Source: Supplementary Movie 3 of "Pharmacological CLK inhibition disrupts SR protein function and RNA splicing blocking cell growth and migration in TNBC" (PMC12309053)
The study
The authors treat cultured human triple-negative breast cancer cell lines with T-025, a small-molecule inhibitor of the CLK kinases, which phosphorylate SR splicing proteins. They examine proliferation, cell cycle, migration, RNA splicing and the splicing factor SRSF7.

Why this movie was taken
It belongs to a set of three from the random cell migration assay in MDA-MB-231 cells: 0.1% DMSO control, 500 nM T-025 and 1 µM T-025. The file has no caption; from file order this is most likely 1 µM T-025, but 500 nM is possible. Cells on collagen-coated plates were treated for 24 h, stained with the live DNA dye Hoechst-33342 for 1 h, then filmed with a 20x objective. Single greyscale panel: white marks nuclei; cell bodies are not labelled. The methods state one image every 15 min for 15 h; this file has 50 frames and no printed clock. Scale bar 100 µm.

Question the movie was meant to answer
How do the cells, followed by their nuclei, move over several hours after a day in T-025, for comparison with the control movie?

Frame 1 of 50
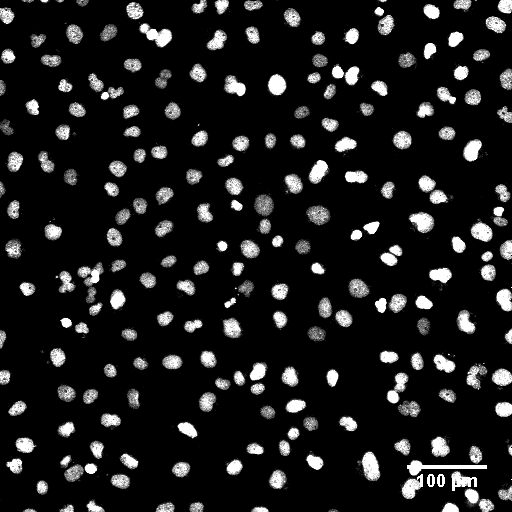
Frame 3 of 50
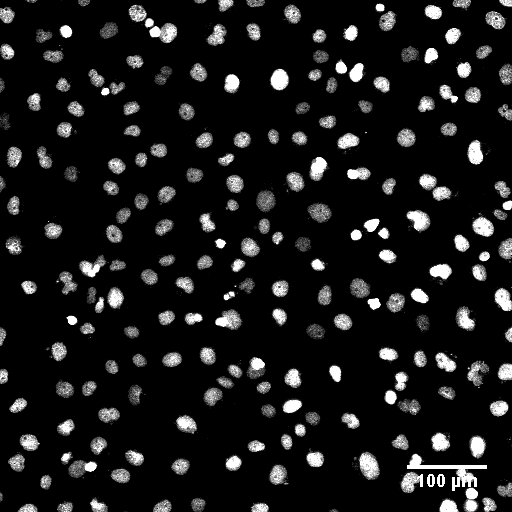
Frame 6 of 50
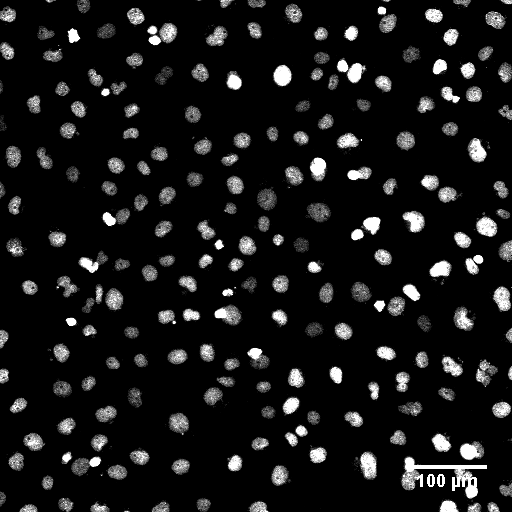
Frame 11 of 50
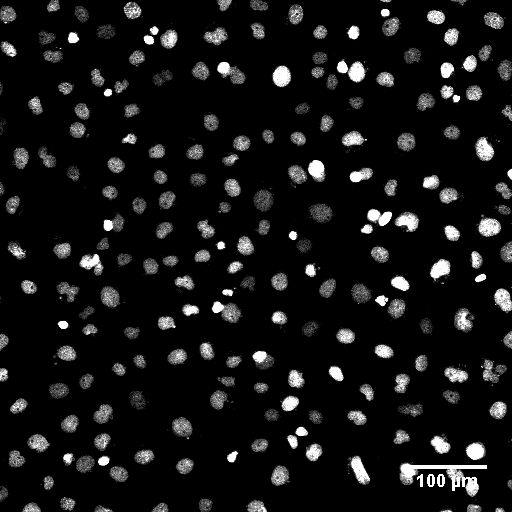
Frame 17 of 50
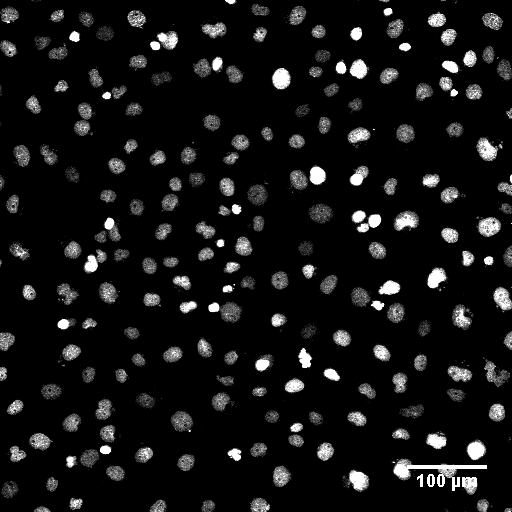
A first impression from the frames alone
Division is absent for 12 h although the cells still crawl. Frames: no nucleus passes through a clear metaphase plate into two matched, decondensing daughters, and the notes record nuclear number staying near 215. The companion film that is probably DMSO shows repeated anaphases at the same sampling. Background knowledge: MDA-MB-231 cells cycle in roughly a day or more, so a field this size should show several divisions in 12 h. Inference: after a day in T-025 the cells are arrested before mitosis, or die when they try to enter it, while crawling is reduced but kept. Enlarged and lobed nuclei fit arrest after DNA replication or earlier failed mitoses. A lower-motility readout may therefore partly reflect cell-cycle state and dying cells, not only altered migration genes.

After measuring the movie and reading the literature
Drugged breast cancer cells stop dividing, still crawl
After a day in the CLK inhibitor T-025, none of about 210 breast cancer nuclei in one filmed field was seen to split in two during about 12 hours, while about 50 divisions are seen in the faster film that is almost certainly the untreated control; the treated cells still creep slowly, and why they stop dividing was not tested.

What is untested comes first: no marker in these films tells which cell-cycle phase the cells are in, and no dye-free treated cells were filmed. The cause below is inference.

A dividing nucleus condenses, forms a bright bar, and the bar splits into two matched bars that fade into daughters. Searching for paired bars and inspecting the candidates gave 0 among about 210 nuclei here, 0 among about 210 in the other slow film, and about 50 in the fast film, which by speed must be the DMSO control. At the control rate about 40 were expected here; none means below about 8% of control. Counts agree: 211 to 211, 209 to 216, 232 to 297. This is one field per condition, scored unblinded, and the saturated first frames are the weakest part.

The cells still move. Displacement grows slightly faster than diffusion, so it is not only jitter, but over eight frames it is about one-seventh of control.

Why no divisions? A second search found 25 plate-like events here; none reached anaphase and most are dead bodies or tilted nuclei, but two are ambiguous. One of these has prophase-like stripes and then stays a compact bar for nine hours or so, which could be arrest in mitosis or death. In the other slow film one nucleus looks as if it enters mitosis, stays condensed about six frames and breaks up. Most nuclei keep an interphase texture and are larger than in control, and the paper reports 4N cells doubling by 48 h. A stop before mitosis is therefore the better reading for most cells, at about 65%. Dye or light alone is unlikely because the control divides under both.

The first reader's last step, that slow movement partly reflects cell-cycle state and dying cells, gains little support. Non-bright nuclei are themselves slow. Nuclear size is unrelated to speed in two films and weakly positive in this one (rho 0.17), opposite to the claim. A FUCCI study of the same cell line found random speed equal in G1 and S/G2, and CLK knockdown slows cells without changing the count ratio. A contribution is not excluded, and the authors say so themselves.

The paper already plots the nuclei ratio of this assay, about 0.9 against 1.2 and not significant at 24 h, and flat growth. CLK1 inhibition is known to cause 4N cells and failed mitosis. The film adds a direct count that separates conditions more sharply than the ratio does. Phospho-H3 staining and imaging from drug addition would decide the mechanism.

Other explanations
1. Mitosis is entered but fails (arrest, catastrophe or slippage) as the main route. For: the MOESM9 case, (416,47) in the main film, aneuploidy in Fig 3F, and TG003-treated HeLa that stay in metaphase and die. Against: few such figures among about 210 nuclei. About 20% during filming; failed mitoses in the first 24 h, before filming, are quite possible and untested.
2. Dye or light toxicity, alone or with drug. Against alone: MOESM8 divides under the same stated protocol. Drug-dye synergy not excluded, though undyed confluence is flat too (Fig 2D). About 8%.
3. Divisions missed by sampling or saturation. Against: the same search finds about 50 in MOESM8. Early frames are weakest. About 3%.
4. Field or density difference. Starting counts 211, 209, 232; the control has uneven gaps. About 3%; one field per dose, so not formally excluded.
5. Ordinary apoptosis explains most of the condensed bodies. Likely (about 60%), but does not explain missing anaphases.
6. Film identity. Labels come from file order; the two slow films could be swapped (500 nM, 1 uM) with no change to the result. Speed ordering matches Fig 2A.

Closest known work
Nearest: PMC4884079 (opened in part). CLK1 knockdown or TG003 gives 4N accumulation and multinucleation; live H2B-GFP HeLa cells enter mitosis, are delayed in metaphase and die; inhibition before late S impairs mitosis, later inhibition allows one division but no next cycle. Same kind of effect. Different drug and cells. Left as new: only the direct count, 0 anaphases in each of two probable T-025 fields against about 50 in control, in MDA-MB-231.
PMC12309053 (source, opened in part): count ratio, FUCCI, 4N; no mitosis scoring found.
PMC5997297 (opened in part): FUCCI-MDA-MB-231, random speed same in G1 and S/G2.
PMC5991599 (opened by keyword): T-025's first description; growth suppression, death (abstract), altered splicing of cell-cycle genes; no live mitosis in passages returned.
PMC11098031 (opened by keyword): other CLK inhibitors alter spindle-assembly transcripts; cites TG003 G2/M arrest.
PMC8041776 (opened by keyword): TG003 lowers proliferation and migration in prostate cells.

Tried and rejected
Solidity threshold for lobed nuclei: uninformative after watershed. Track-based condensation detector: 0 in the main film although the f14 event is visible, so discarded and replaced by the onset search that finds it. Dead-body motion as an immobile floor: 7 tracks, moving as much as the rest. Apparent split in MOESM9 f17 (292,30): two separate nuclei approaching and passing. MOESM9 (204,189) f27-34: condenses and breaks into clumps, not a division. Raw plate counts (25, 62, 268) and strict anaphase candidates (10, 11, 77) are not event counts: fast movement and overlap inflate them, most of all in MOESM8; the MOESM8 plate events were not viewed. My earlier statement that metaphase bars are missing and that nuclear size does not predict speed in any film was too strong and is narrowed here.

